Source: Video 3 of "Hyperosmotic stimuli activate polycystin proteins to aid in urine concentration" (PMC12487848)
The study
The authors ask whether extracellular osmolality acts on the polycystin proteins PC1 and PC2, which are mutated in polycystic kidney disease, and look at calcium, microtubules and water channel location in cultured cells, mouse kidney and patient tissue.

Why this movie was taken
It is part of the examination of microtubule growth dynamics. Live cells express EB3-tdTomato, which binds the plus ends of microtubules; signal is shown dark on a light background. The matching figure uses C2C12 mouse myoblasts; the video caption does not name the cells. Four panels: top row control (CTL), bottom row PC2 knockout (PC2 KO; this label is absent from the first frame); left column 300 mOsm (isosmotic), right column 400 mOsm (hyperosmotic). Whether left and right show the same cells is not stated. Imaged with a 63x oil objective on an Airyscan confocal. A clock at lower left runs from 0.00 to 163.18, with no unit printed (probably seconds). The scale bar has no printed length; it is 10 µm in the matching figure.

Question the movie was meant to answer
How do the length and movement of EB3-labelled microtubule ends compare between the two osmolalities, and between control and PC2-knockout cells?

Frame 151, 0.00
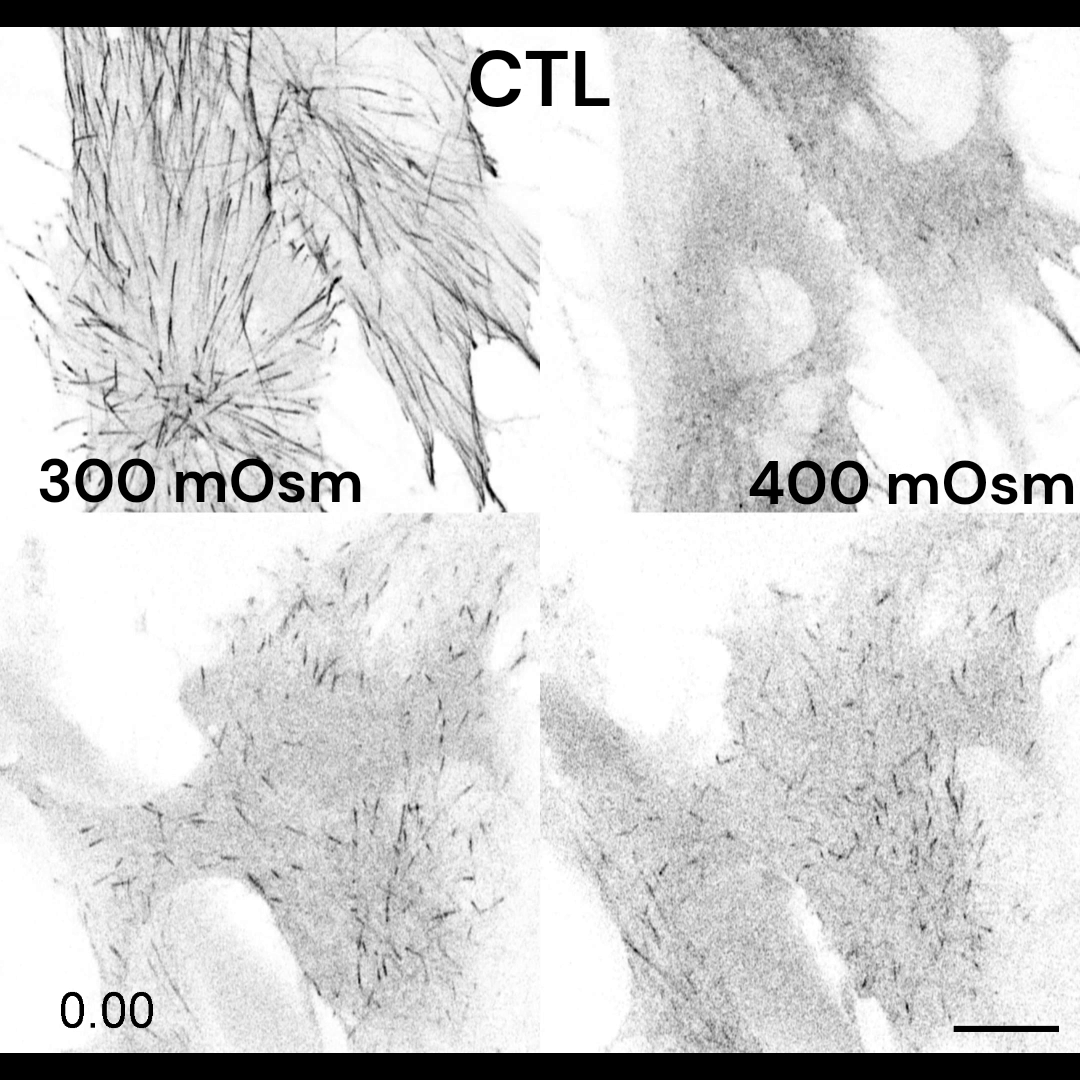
Each cell's microtubules grow by adding GTP-tubulin at their plus ends. EB3 binds the newly added tubulin and leaves as the lattice matures, so a growing end carries a comet whose length generally reflects growth rate and how long that cap lasts. Hyperosmotic medium draws water out of cells, concentrating the cytoplasm, tubulin and ions. The experiment asks whether this changes plus-end growth, and whether the change needs PC2, a calcium-permeable cation channel.

In isosmotic medium, control cells hold a dense, polarised array: long EB3 streaks fan out from a focus, probably the centrosome, and run into the tapered processes. Some streaks are long enough that EB3 may also coat older lattice, as happens when it is highly expressed. Control cells at 400 mOsm already differ: EB3 is mostly diffuse in the cytoplasm around pale nuclei, with sparse short specks and a few lines in a process at the edge. Few ends there seem to hold a long cap, though expression or focal plane could contribute.

PC2-knockout cells carry many short, separate comets at both osmolalities, with no comparable loss at 400. Their comets are shorter than the control's even at 300 mOsm. A single frame cannot show growth speed.

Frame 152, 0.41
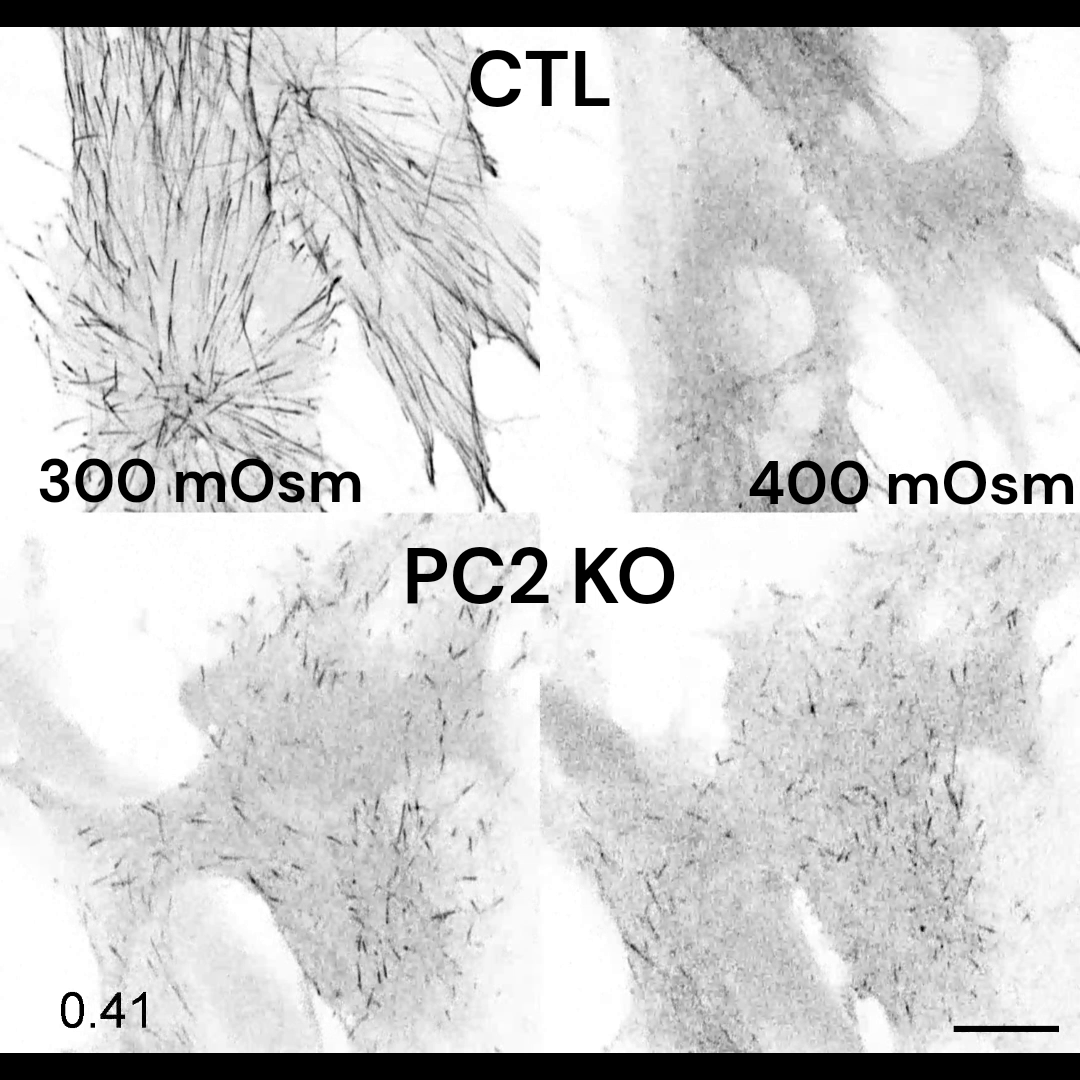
Plus ends did not advance measurably in any panel, as expected over so short a step. If the clock is in seconds, a plus end growing at the 0.1–0.3 µm/s typical of cultured mammalian cells would add only about 0.1 µm of tubulin in this interval, far less than the length of one comet. The PC2-knockout comets, including the file of short ones along a shared track in the isosmotic cell, keep their positions and spacing, as do the control's long isosmotic streaks.

Persistence does make the first frame's contrast more secure. Control cells at 400 mOsm still show mostly diffuse EB3, with some specks recurring in place, so the scarcity of comets is not a one-frame fluctuation. The smoother cytoplasm is probably image compression rather than EB3 redistributing. Whether the control's long streaks are moving caps or EB3-coated stable lattice needs a longer interval to decide.

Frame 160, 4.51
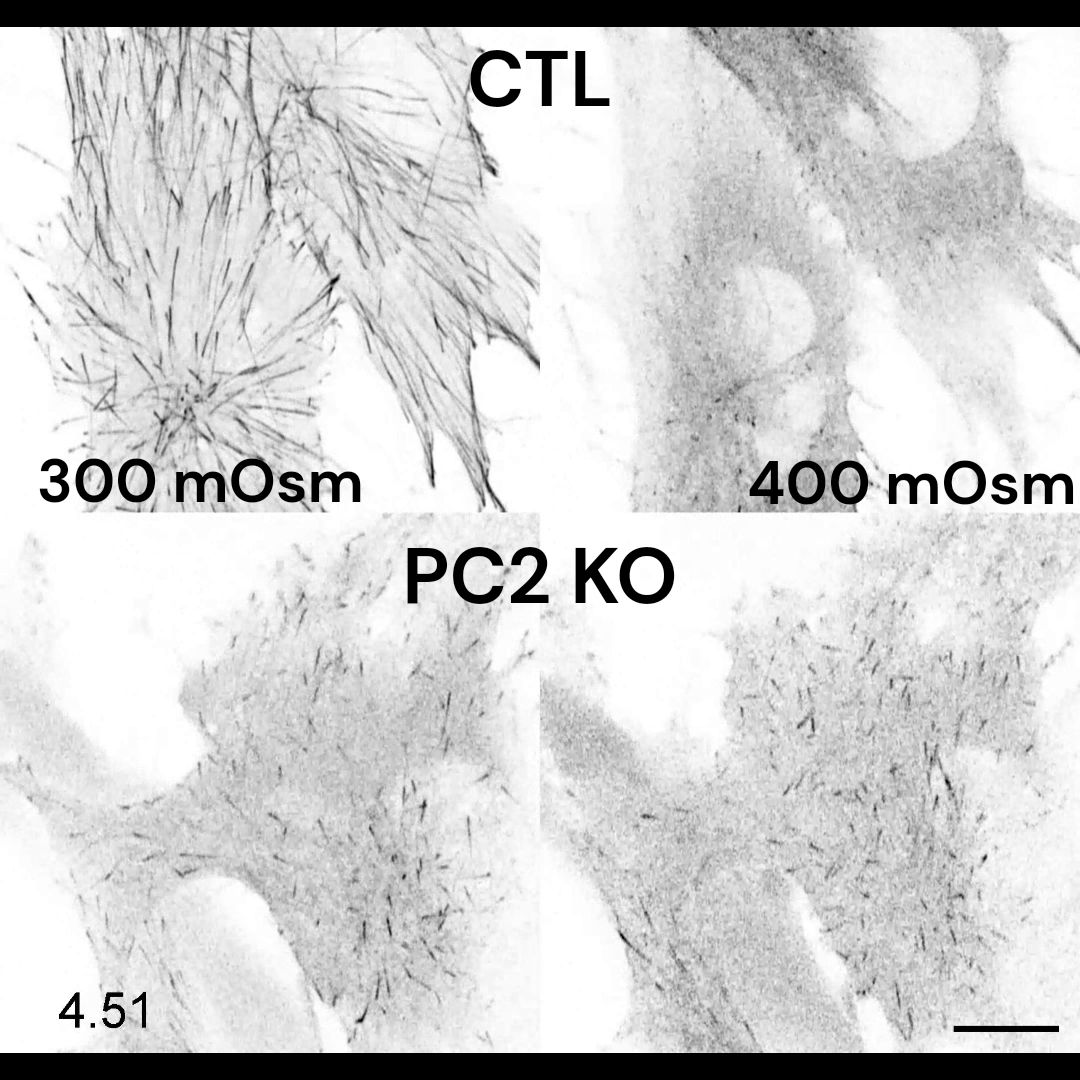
Microtubule plus ends are now visibly growing and turning over in the PC2-knockout cells. By 4.51 the short EB3 comets form a new pattern at both osmolalities, and the file along a shared track in the isosmotic cell has broken up, while cell outlines stay put. Each comet keeps its cap only by adding tubulin faster than the lattice behind it matures, so the pattern moves with the growing ends. Comets that can be followed advance at about 0.3 µm/s in both knockout panels, if the clock is in seconds and the bar is 10 µm, so hyperosmolality has not slowed growth there.

In isosmotic control cells, many streaks around the focus have shifted outward along their radial paths, which favours long moving caps. Those along cell margins and in process tips largely persist, and may be overlapping ends or EB3-coated older lattice.

Control cells at 400 mOsm hold mostly diffuse EB3, but a handful of short specks creep forward at roughly 0.1–0.2 µm/s. Growth therefore seems sparse and slow there rather than absent, although this plane passes through nuclei and could miss ends near the substrate.

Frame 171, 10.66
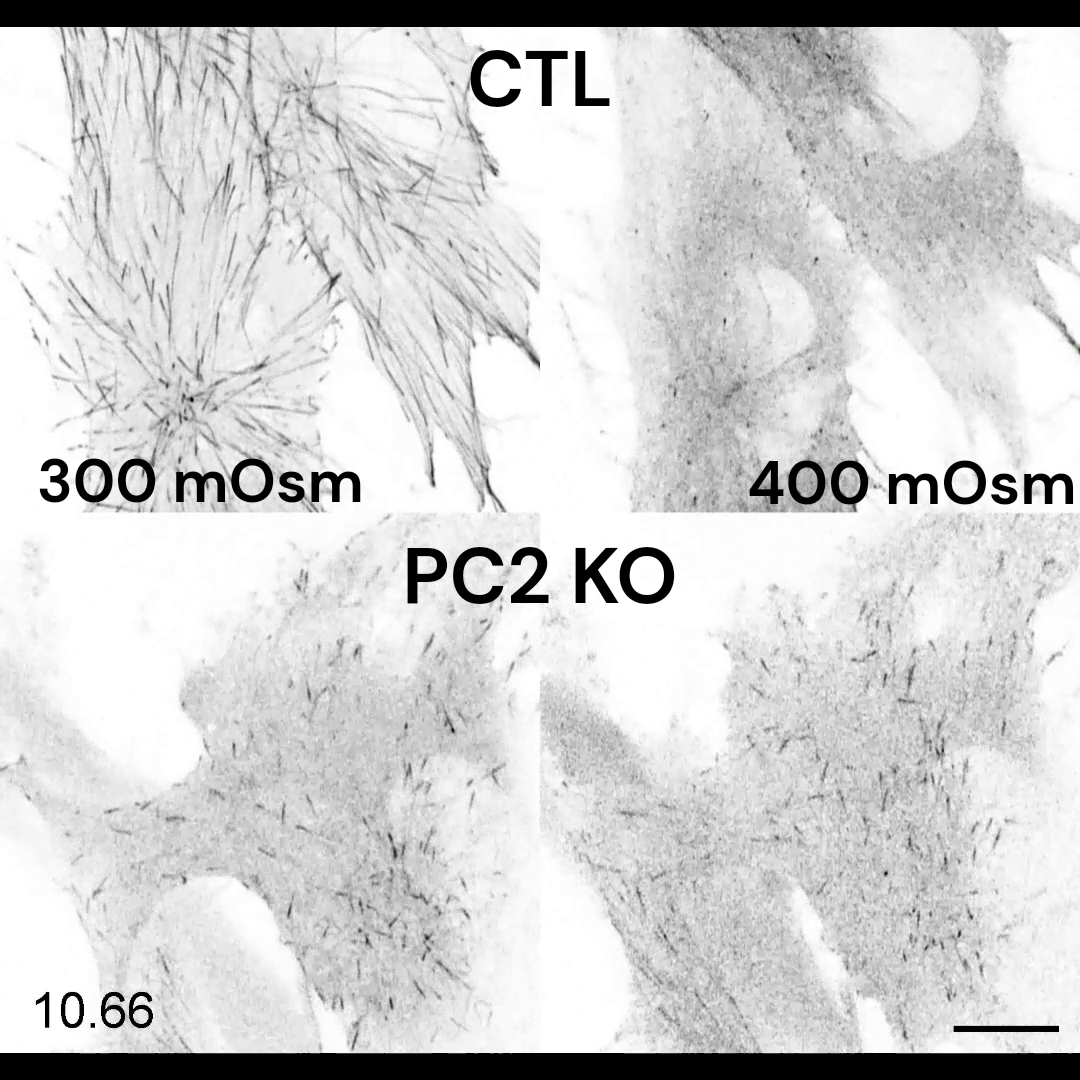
Plus ends keep growing and being replaced in isosmotic control cells and in PC2-knockout cells at both osmolalities, with no change in each condition's pattern. In isosmotic control cells, streaks around the focus move outward while their radial layout holds, as expected if a fixed organising centre, probably the centrosome, keeps sending ends along similar routes. Streaks along margins and in process tips still largely stay put, so coated older lattice remains possible there.

Knockout comets again form new arrangements and remain short and numerous, so hyperosmolality has still not suppressed growth in those cells.

Control cells at 400 mOsm keep diffuse EB3 with scattered specks, a few of which creep away from the perinuclear region. Their gap and tapered process match the isosmotic panel, and the knockout pair match too, so each pair is probably the same cells. That makes cell-to-cell expression a weaker explanation for the control's comet loss. Focus is a stronger one: in the cell with the main focus, the nucleus is plain at 400 mOsm but not in the isosmotic panel, so the two control planes probably differ, perhaps with shrinkage. The knockout planes show the same nucleus in both.

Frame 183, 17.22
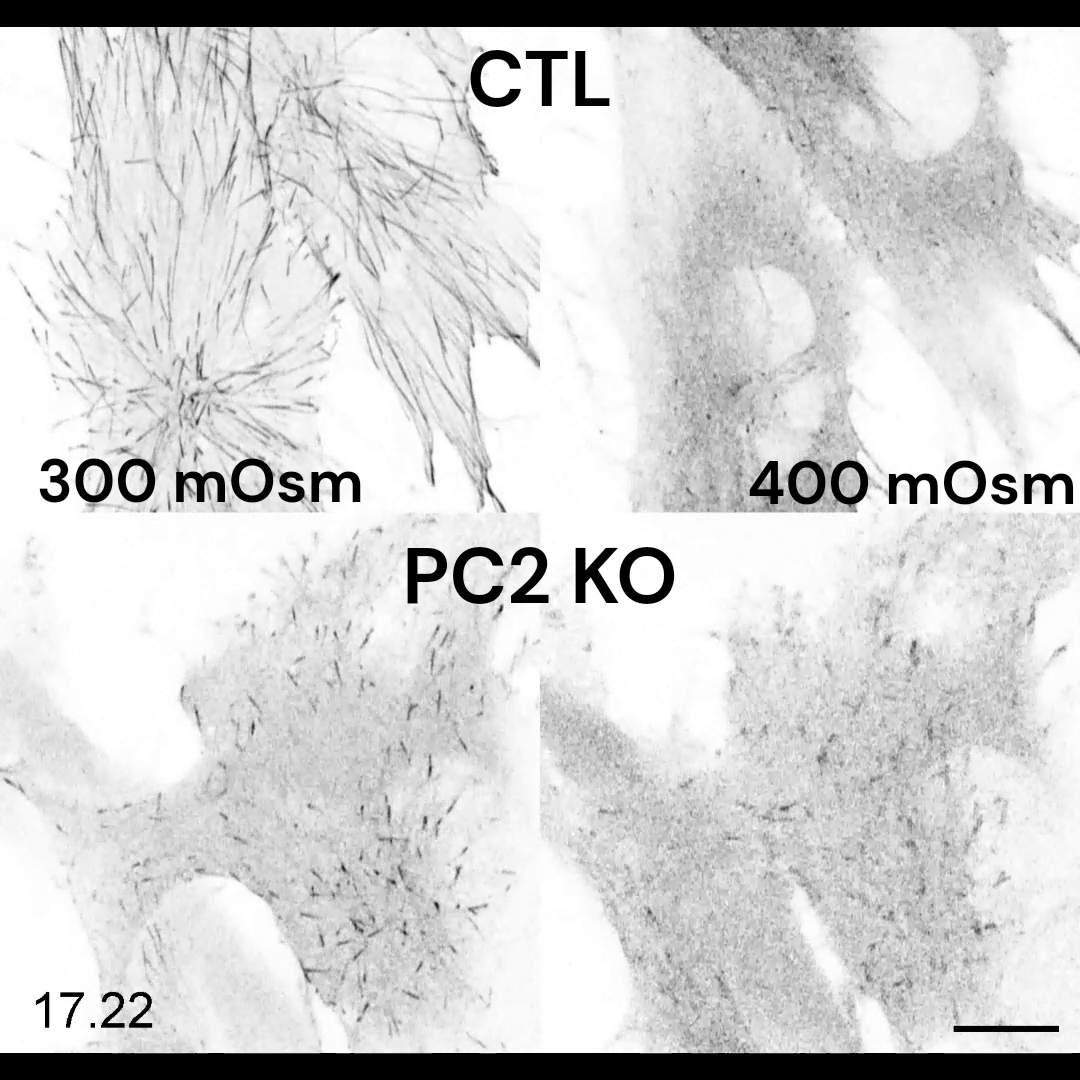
Plus ends go on growing and turning over in the isosmotic control cells and in both knockout panels. In the isosmotic knockout cell, most comets that can be followed run outward from one region of the cell body beside the nucleus. Short comets there need not mean a disorganised array, though the centre itself is not resolved.

In isosmotic control cells, EB3 has dimmed since the start, with streaks and cytoplasm each down by about a third. That parallel loss fits bleaching better than EB3 leaving plus ends.

Knockout comets at 400 mOsm look fainter now, but they also blurred and then sharpened again within this interval, so I read this as fluctuating focus or image quality rather than EB3 loss. Their apparent length at this moment should not be compared with the other panels.

Control cells at 400 mOsm remain largely diffuse. Faint lines meet beside the nucleus, close to where the isosmotic array has its focus, and the few short comets that advance mostly head away from that region. Some radial microtubule growth therefore probably survives there, with few ends holding a long EB3 cap.

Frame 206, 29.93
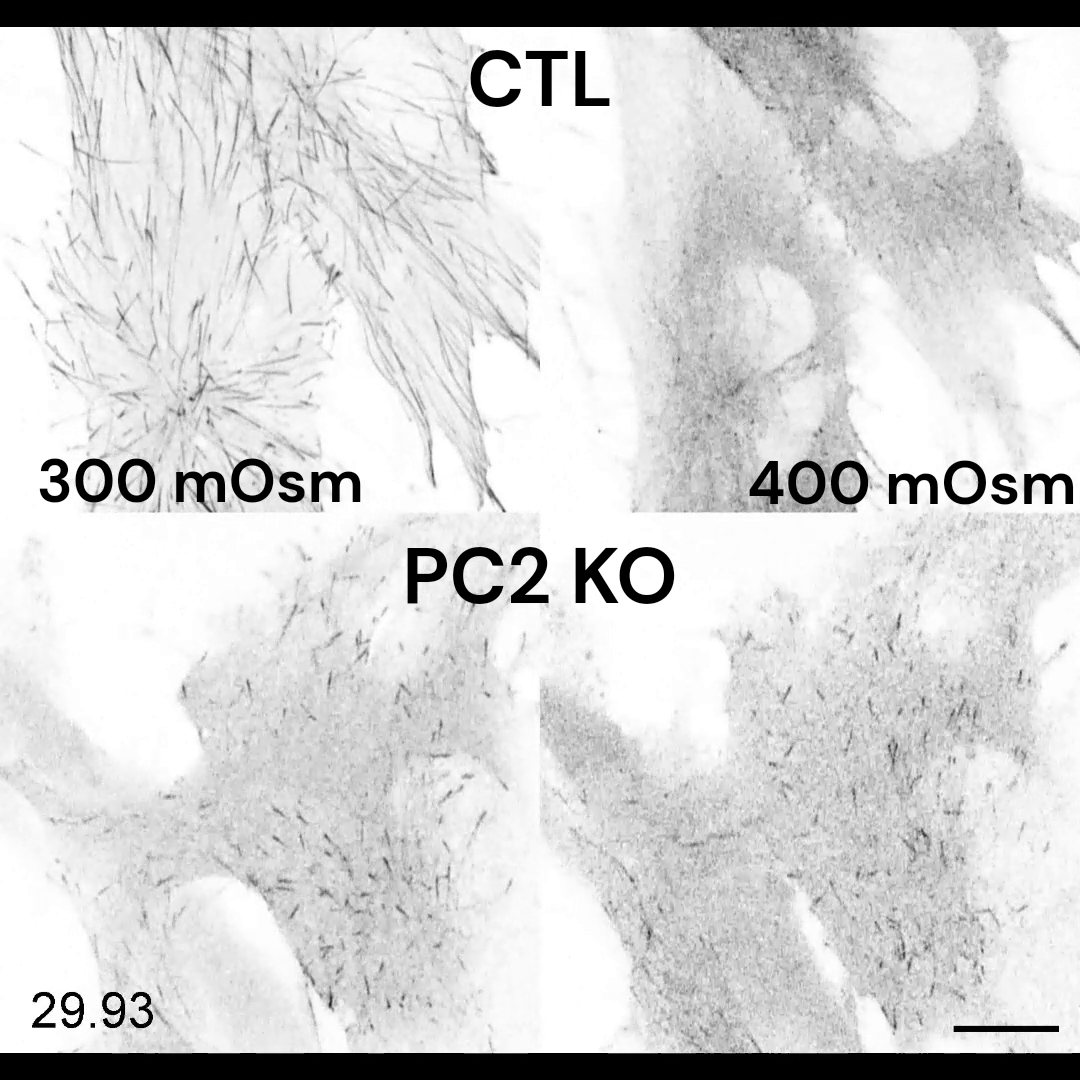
PC2-knockout cells keep growing microtubules at 400 mOsm. Their EB3 comets sharpened again soon after 17.22 and stayed distinct while changing position, which supports focus or image quality, rather than EB3 loss, as the cause of the earlier fading. Now that both knockout panels are sharp, comet length looks similar at the two osmolalities: about 1 µm across the bright part if the bar is 10 µm, against about 2 µm and more for isosmotic control streaks. Knockout cells therefore probably hold a short cap whatever the osmolality, although higher EB3 expression could lengthen the control's streaks.

Faster growth does not explain the control's long streaks. If the clock is in seconds, their ends advance at about 0.2 µm/s, no faster than the knockout's 0.25–0.3 µm/s, so EB3 probably lingers longer behind each control end.

In the isosmotic knockout cell, comets look more scattered in a single view, but most still travel outward from the same region. Control cells at 400 mOsm keep faint lines fixed beside and across the nucleus, more like lightly EB3-coated, stable microtubules, while a few short comets advance at only about 0.1 µm/s.

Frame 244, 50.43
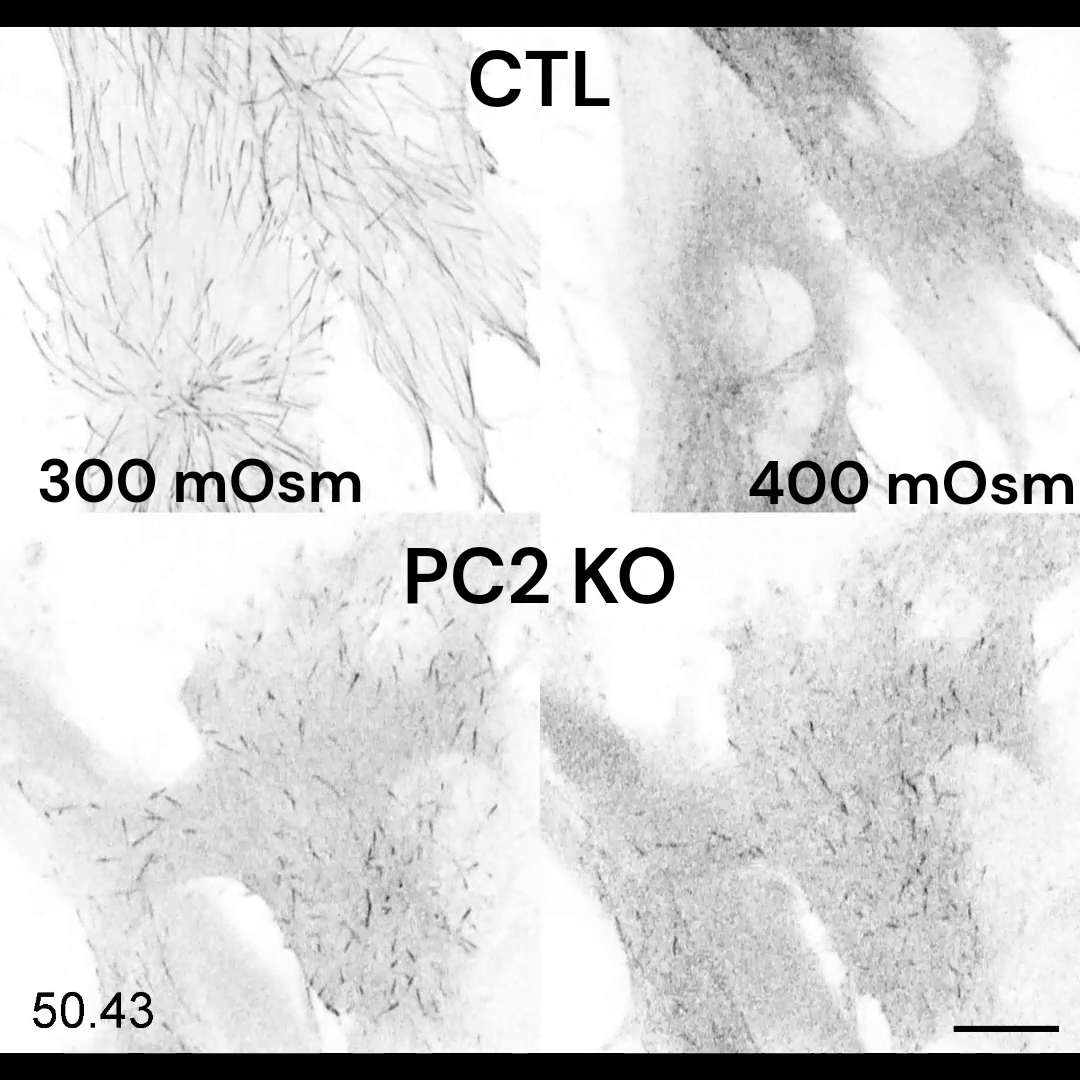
Growing plus ends keep renewing in the PC2-knockout cells, and at 400 mOsm some reuse the same route. Short comets line up along the narrow strip of cytoplasm beside the cleft at 29.93, thin out, then form a new file there by 50.43. Those that can be followed in the strip mostly run away from the main cell body, so successive ends probably follow existing microtubules or the strip's shape. Comet abundance and apparent length stay similar at the two osmolalities.

In isosmotic control cells, streaks converge on two persistent foci, one low in the field and a second in the neighbouring cell, probably each cell's centrosome, while individual ends around them grow outward.

EB3's distribution also separates the conditions. In isosmotic control cells most visible EB3 sits on microtubules over a pale cytoplasm, whereas at 400 mOsm it remains largely diffuse, with fixed faint lines and a few short comets creeping forward at about 0.1 µm/s. This would fit fewer or shorter binding caps and slower growth, but display scaling and focus could exaggerate it. Knockout cells keep diffuse EB3 plus comets at both osmolalities.

